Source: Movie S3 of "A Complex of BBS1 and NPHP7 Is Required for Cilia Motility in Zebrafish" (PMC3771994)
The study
The authors use morpholinos to knock down two genes linked to human ciliopathies, bbs1 and nphp7.2, in zebrafish embryos, and examine kidney development, body form and cilia.

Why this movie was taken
It is one of the control recordings made along the pronephric (embryonic kidney) tubule, here in the cloaca area, for comparison with knockdown embryos. The embryo is a live control from the Tg(βact:Arl13b-GFP) line, in which GFP labels cilia in various organs, at 55 hours post-fertilization. The methods say control embryos received p53 morpholino only. Embryos were treated with BDM (40 mM for 5 min, then 20 mM during imaging) to remove interfering signal from blood flow, and mounted in agarose. Single greyscale panel, GFP fluorescence, confocal, 25x objective. Acquired at 30 frames per second and replayed in real time; 60 frames, so about 2 s if none were dropped. No clock is printed. Scale bar 10 µm. The frames carry no structure labels.

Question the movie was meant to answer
Do the labelled cilia in this region move, and if so, how?

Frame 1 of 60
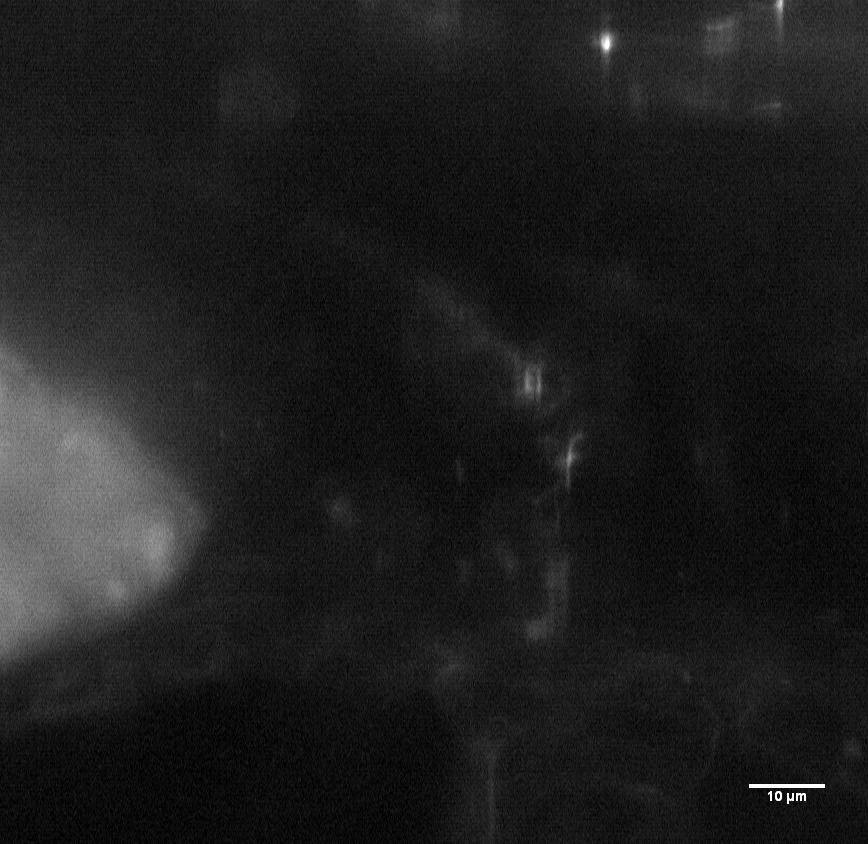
The pronephric duct carries filtrate from the glomerulus to the cloaca, and its epithelial cells project cilia into the lumen. In other zebrafish work the distal duct mixes multiciliated cells with single-cilium cells, and its motile cilia help drive fluid toward the outlet (PMC1781496). Arl13b-GFP sits in the ciliary membrane, so it reports the cilium's shape whether or not it moves. BDM inhibits muscle myosin and so suppresses heartbeat and blood flow; ciliary dynein should keep working, leaving any fast, local bending attributable mainly to the cilia. This control sets the baseline for judging whether losing bbs1 or nphp7.2 alters motility.

At 55 hpf, the labelled cilia form a faint oblique streak that turns into a descending series, probably following the terminal duct as it bends toward the cloacal opening. The broad glowing wedge beside it is probably autofluorescent yolk extension. Just past the bend a slender shaft about 8 µm long is resolved, with a curved end and a thickened middle: either one cilium or two that overlap. Just upstream, the signal splits into short strands lying side by side, most simply neighbouring cilia. Curvature alone does not prove beating, so motility must be judged from whether these shapes change in the following frames.

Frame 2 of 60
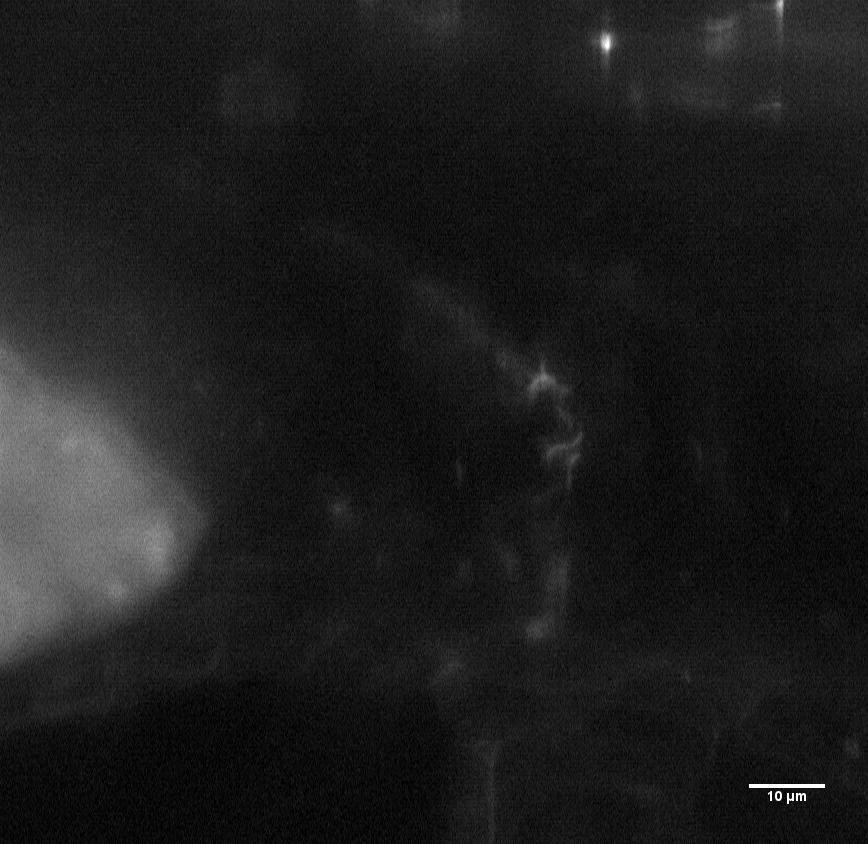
The cilia near the bend of the duct are moving: within one frame interval, about 33 ms, both resolved groups take up new shapes. Past the bend, the slender, nearly straight shaft gives way to a sinuous arm reaching about 5 µm to the side, above a short stub that points toward the cloaca. Upstream, the parallel strands give way to an arch with a short spike. The yolk extension and surrounding tissue hold still, so embryo drift or a muscle twitch cannot explain this. Axonemal dynein sliding the microtubule doublets is the likely motor, although lumen fluid pushed by neighbouring cilia could add passive bending.

The change upstream could come from one strongly bending cilium or from a cluster whose members swing together and apart. Likewise, arm and stub may be two cilia that overlapped in the first frame, or one shaft looping partly out of focus. Two frames cannot yet give beat frequency, direction or waveform. Signal farther toward the cloaca stays too diffuse to judge.

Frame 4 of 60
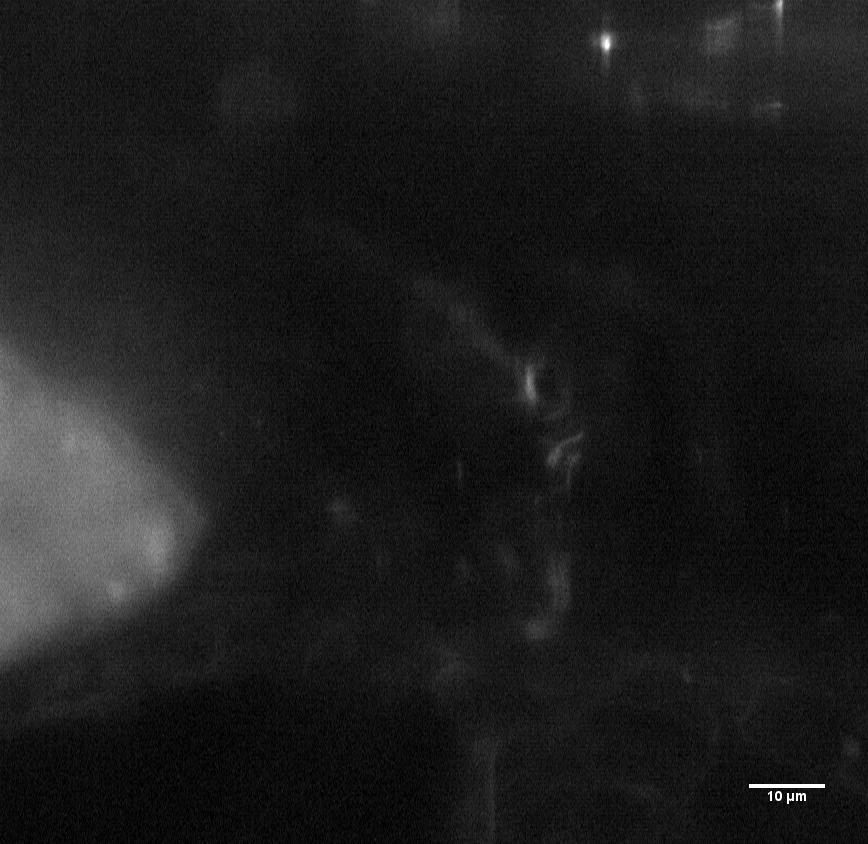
The cilia at the bend keep changing shape every 33 ms, so the movement is sustained and consistent with active beating. The cilium just past the bend keeps one end in nearly the same place while the rest goes from a sinuous arm to a sharply angled one, then to an oblique arm with a broadened free end. That is what a basal body anchored in the duct wall would produce as dynein bends the axoneme, so the steady end is probably the base. The stub below is present throughout and hooks back to its own point on the outer side of the bend, about 3 µm nearer the cloaca. That favours a second cilium with a separate base over one shaft looping out of focus.

Upstream, the arch separates into two strands and then a single bright shaft, perhaps cilia coming together or one turning into the focal plane. A short rod outside the duct, possibly a primary cilium, stays still, again arguing against drift. In other work zebrafish pronephric cilia beat at about 20 Hz, too fast for this frame rate to follow each stroke, so frequency and direction remain unread.

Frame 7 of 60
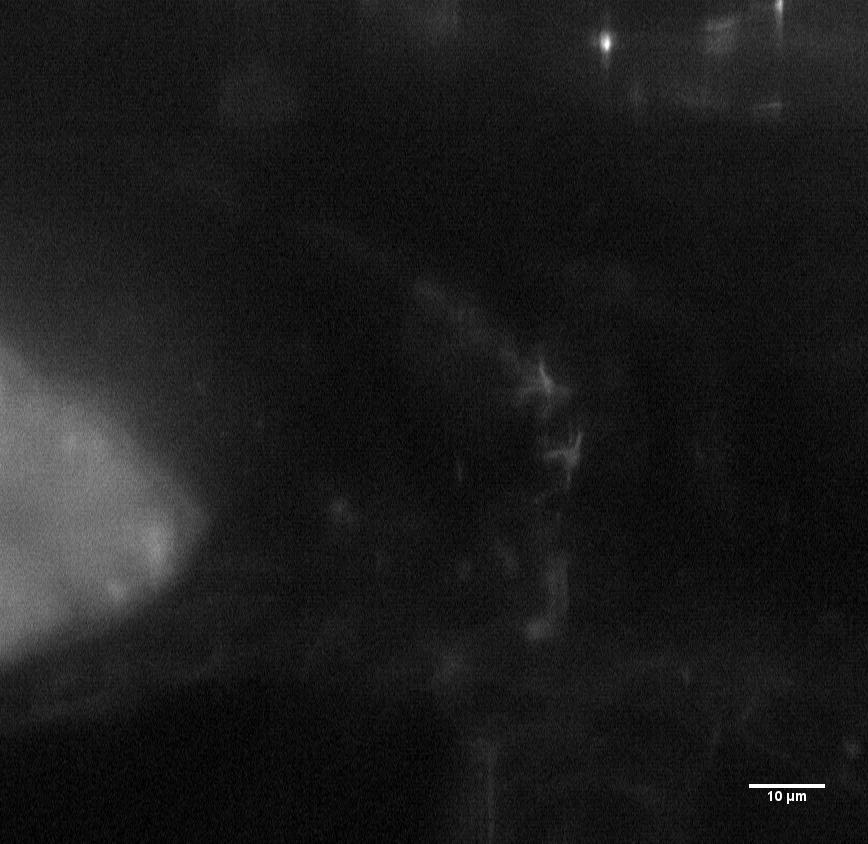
The cilia at the duct's bend are now repeating shapes, the mark of a cyclic beat rather than random jostling by fluid. The cilium just past the bend runs as an oblique arm, goes to a right-angled form, returns to the oblique arm and folds again, with its presumed base fixed. Dynein activity alternating between opposite sides of the axoneme would give such recurring bends. The stub is nearly gone in the first right-angled frame, when a bright arm lies across the lumen, so that right angle may be two cilia meeting; in frame 7 the stub is back and the fold belongs to the upper cilium. Upstream, strands and a tent-like form alternate, with two distinct strands at one point, favouring several cilia.

A two-frame recurrence past the bend fits roughly 15 Hz, but sampling at 30 frames per second could disguise a faster beat. The clearest upstream tents come at frames 2 and 5, three frames apart, so the two groups need not share a rate. Nearest the cloaca, a straight pair of strands bows sideways by about 0.5 µm between frames 3 and 5 while its hooked tip stays put, so this part is not rigid.

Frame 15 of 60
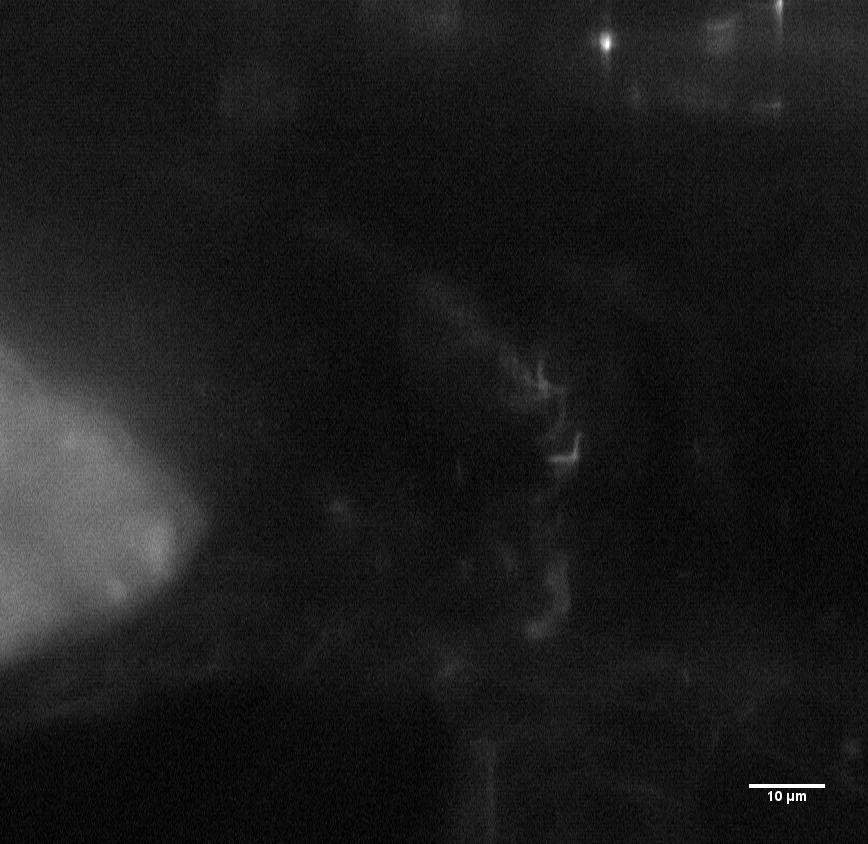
The cilia keep beating through this interval, about 0.27 s, and the rhythm past the bend looks steadier. The cilium there lies sideways in a fold or right angle in the odd-numbered frames (7, 9, 11, 13, 15) and in oblique or crossed forms in the even ones, with its presumed base still fixed. Sustained dynein-driven cycling near 15 Hz would do this, and about 45 Hz would look the same. The upstream group does not share this parity: its compact tent returns at frames 5, 8 and 11, a three-frame repeat that fits 10 or 20 Hz. Neighbours may therefore run at different rates. The stub drops out at frames 11 and 15, when the sideways arm is bright, so its cilium has probably swung across the lumen.

A faint curved strand between the two groups also moves, probably another cilium crossing the focal plane. Nearest the cloaca, the paired strands kink at frames 13 and 14: their lower part is pushed about 0.5 µm away from the yolk side while the middle bends the other way, and by frame 15 the middle has swung out too. The hooked tip and a rod beside it stay still, so the bending is local. Cilia flexing there, or a narrow duct wall pushed by moving fluid, could explain it.

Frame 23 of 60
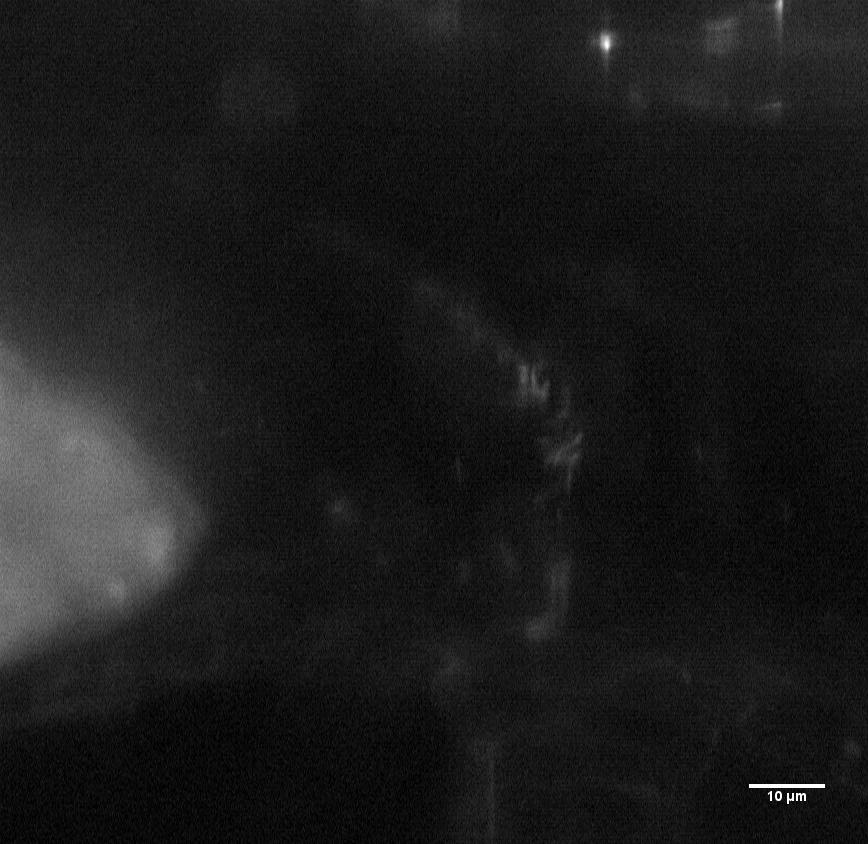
The cilia at the bend keep beating, but the strict alternation I described does not hold, so their frequency is less certain than I implied. The cilium just past the bend was a sharp right angle at frame 15. At frames 19 and 23, where that pattern predicts another fold, it shows oblique, crossing arms, while frames 20 and 22 share a more upright form. A beat slightly off 15 Hz (or off its 45 Hz alias) would slip in phase this way; so would variable dynein-driven strokes or a dropped frame. Upstream, the compact form and the parallel strands follow one another without a clear repeat.

The stub is back from frame 16, drops out at 21 when a lower arm lies sideways across the lumen, and returns at 22. That favours a second cilium swinging between the two positions. The rod outside the duct stays still, so the movement remains local to the lumen. Nearest the cloaca, the paired strands stay bowed away from the yolk side through frame 21, most at frame 18 (about 0.5 µm), and straighten by 22. This bow lasts several frames, much longer than the strokes at the bend, which suggests slow or passive bending rather than a resolved beat.

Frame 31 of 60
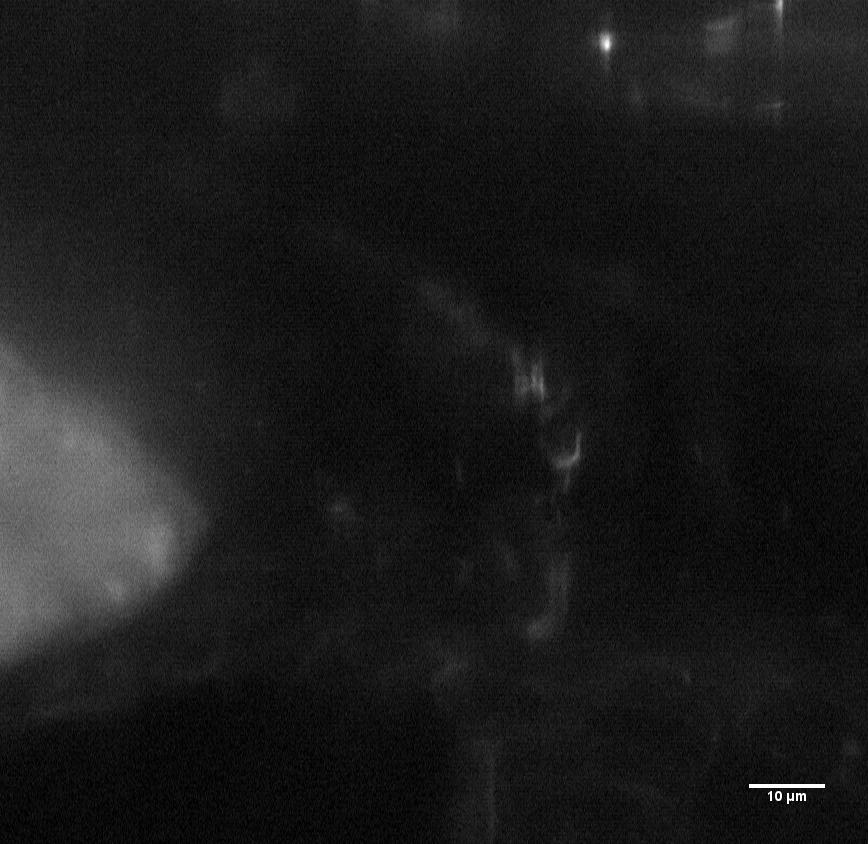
The cilium just past the bend keeps beating with its presumed base fixed. At frame 31 it is caught as one smooth J, about 7 µm along the curve, with the stub visible separately below. Dynein can concentrate such a bend in mid-shaft, so at least some of the earlier folds are probably this bend sampled mid-stroke.

Folds occur at frame 26, then at 27, 29 and 31, with crossed arms at 25, 28 and 30. The parity has therefore slipped a second time. A single dropped frame cannot explain two slips; a beat slightly off 15 Hz, an alias of it, or variable strokes could. At frame 28 the crossing is resolved into two arms with separate outer ends, and the stub is gone, so the crossed arms are probably two cilia and the stub is the lower one pointing along the duct.

Upstream, the cilia pass irregularly through a flat arch, a single shaft, a compact peak and parallel strands, so no shared phase with the cilia past the bend is evident. The paired strands nearest the cloaca stay nearly straight through this interval, after their earlier bowing.

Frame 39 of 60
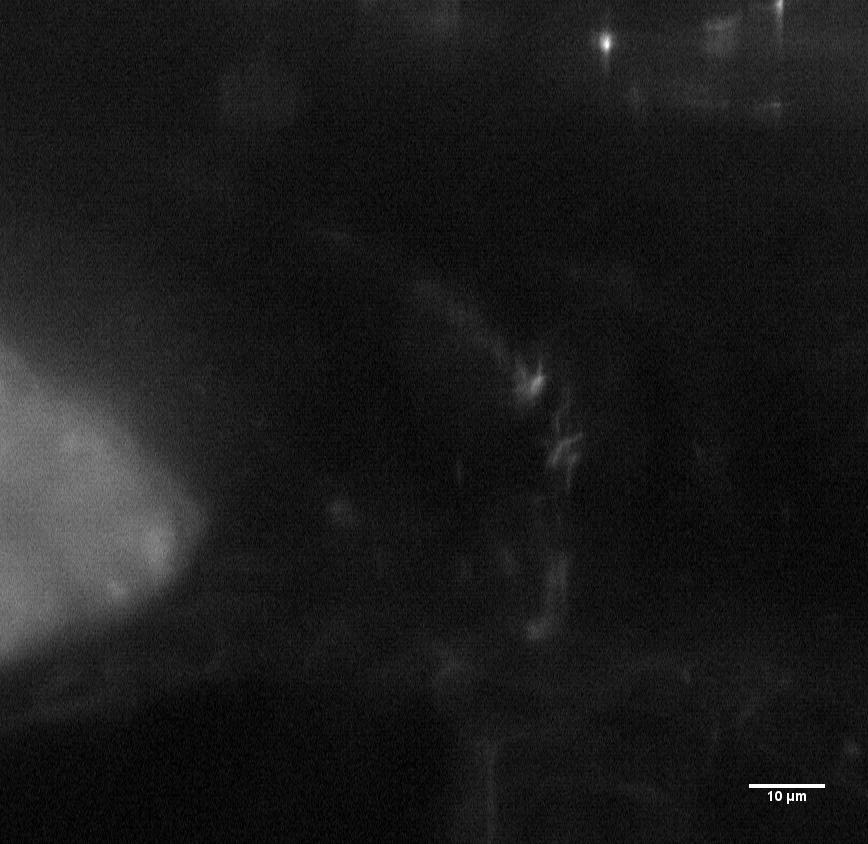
The cilia at the bend keep beating, and frame 33 shows why the site just past it looked so changeable: two arms lie side by side across the lumen with separate ends on its outer side, about 3 µm apart, and no stub. Two cilia anchored next to each other, both swung sideways, would give this; the stub is then the lower one pointing toward the cloaca. The upper cilium goes from its J to upright, sideways and oblique forms and is upright again at frame 38.

The cilium in the gap between the two groups is clear at frames 36 and 38, and by frame 39 it is a shallow S about 5 to 6 µm long. Opposite curvatures along one shaft suggest dynein-driven bends travelling along the axoneme, though one frame cannot show the direction of travel. This cilium tends to resemble itself three frames later, and upstream a similar spike appears at frames 32, 35 and 38. That would fit 10 or 20 Hz, while the cilia past the bend still favour a two-frame repeat, so no common rate is established.

Nearest the cloaca, the paired strands bow away from the yolk side at frames 34 to 38, then reverse within a frame or two. The rod outside the duct and the hooked tip at the outlet stay still.

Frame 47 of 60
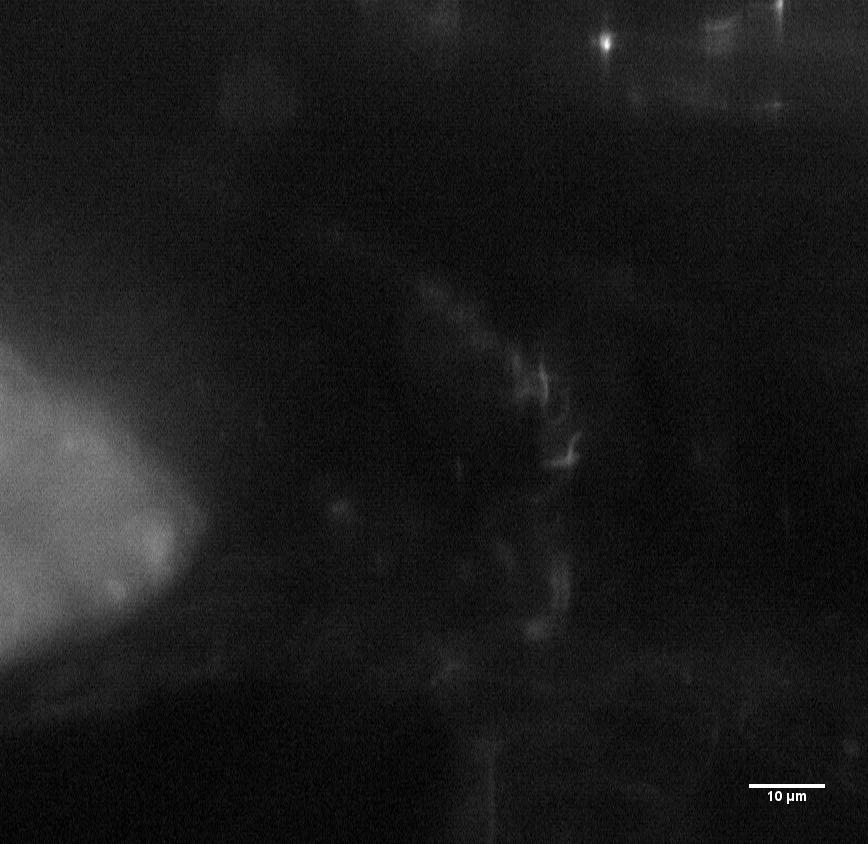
The cilia keep beating about 1.5 s into the recording, but past the bend the rhythm is imperfect. The upper cilium passes through sideways and oblique forms to a fold at frames 43 and 44, a loop-like form with its neighbour at 46 and another fold at 47. Its outer end stays in place throughout, as expected of a shaft anchored by its basal body. Two successive folds break the two-frame alternation; the upstream cilia change over the same step, from two strands to one shaft, so this is not a duplicated frame. Dynein-driven strokes that vary in timing, or two overlapping cilia out of step, could explain it.

The stub is weak or missing at frames 41, 43 and 47, when the sideways arm is bright, as expected if the lower cilium has swung across the lumen into line with the upper one. The cilium in the gap changes from a shallow S to a faint hook and still tends to repeat every three frames, which keeps a rate near 10 or 20 Hz possible for it.

Nearest the cloaca, the paired strands complete a swing of about 0.9 µm toward the yolk side by frame 40, recover slowly, then jump about 0.7 µm the other way between frames 45 and 46. The hooked tip does not move, so this is local bending, by the cilia themselves or by fluid pressing on them.

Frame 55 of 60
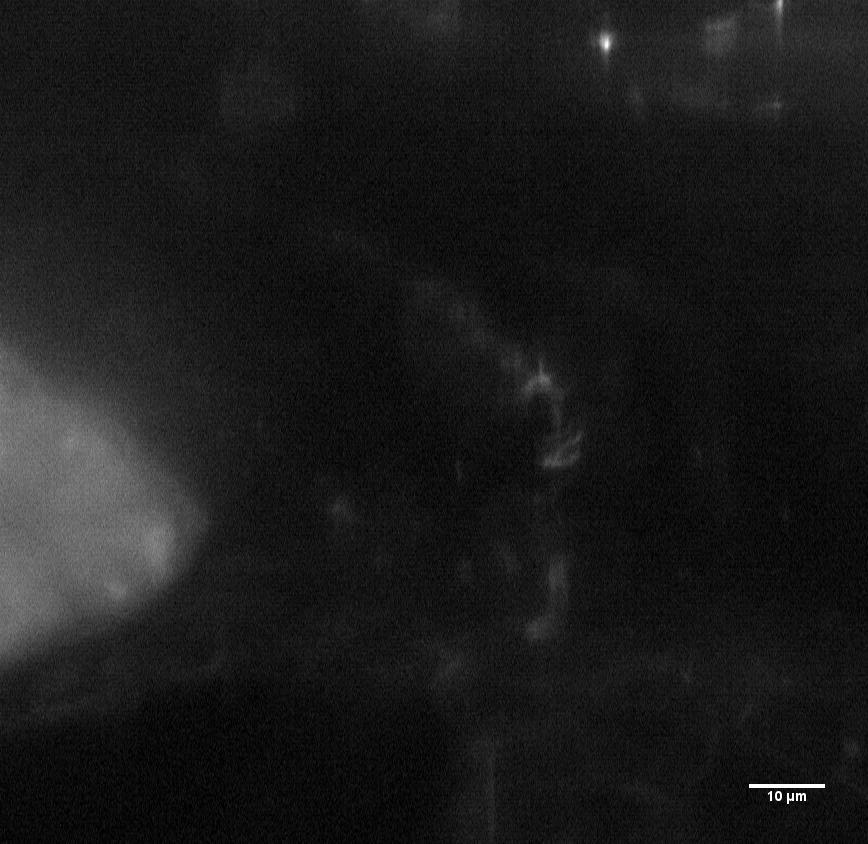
The cilia at the bend are still beating about 1.8 s into the recording, with no sign of slowing, and two cilia past the bend are again resolved together. At frame 55 two arms spread from a shared point inside the lumen toward separate ends on the outer side of the bend, and frame 48 shows the pair lying nearly parallel. Two cilia anchored about 3 µm apart, with their shafts overlapping, give this and also the recurring crossed arms. Some brighter folds without a stub are therefore two cilia meeting rather than one bent shaft, which weakens frequency estimates based on them.

Upstream, the cilia pass from a compact form to a single shaft at frame 51, then to an arch with a spike much like frame 2, so shapes recur without an obvious steady period. The gap cilium swings from a hook to a steep strand. Nearest the cloaca, the paired strands stay bowed slightly away from the yolk side (0.2 to 0.3 µm) from frame 48 and straighten by 55, a slow relaxation rather than a stroke-by-stroke beat.

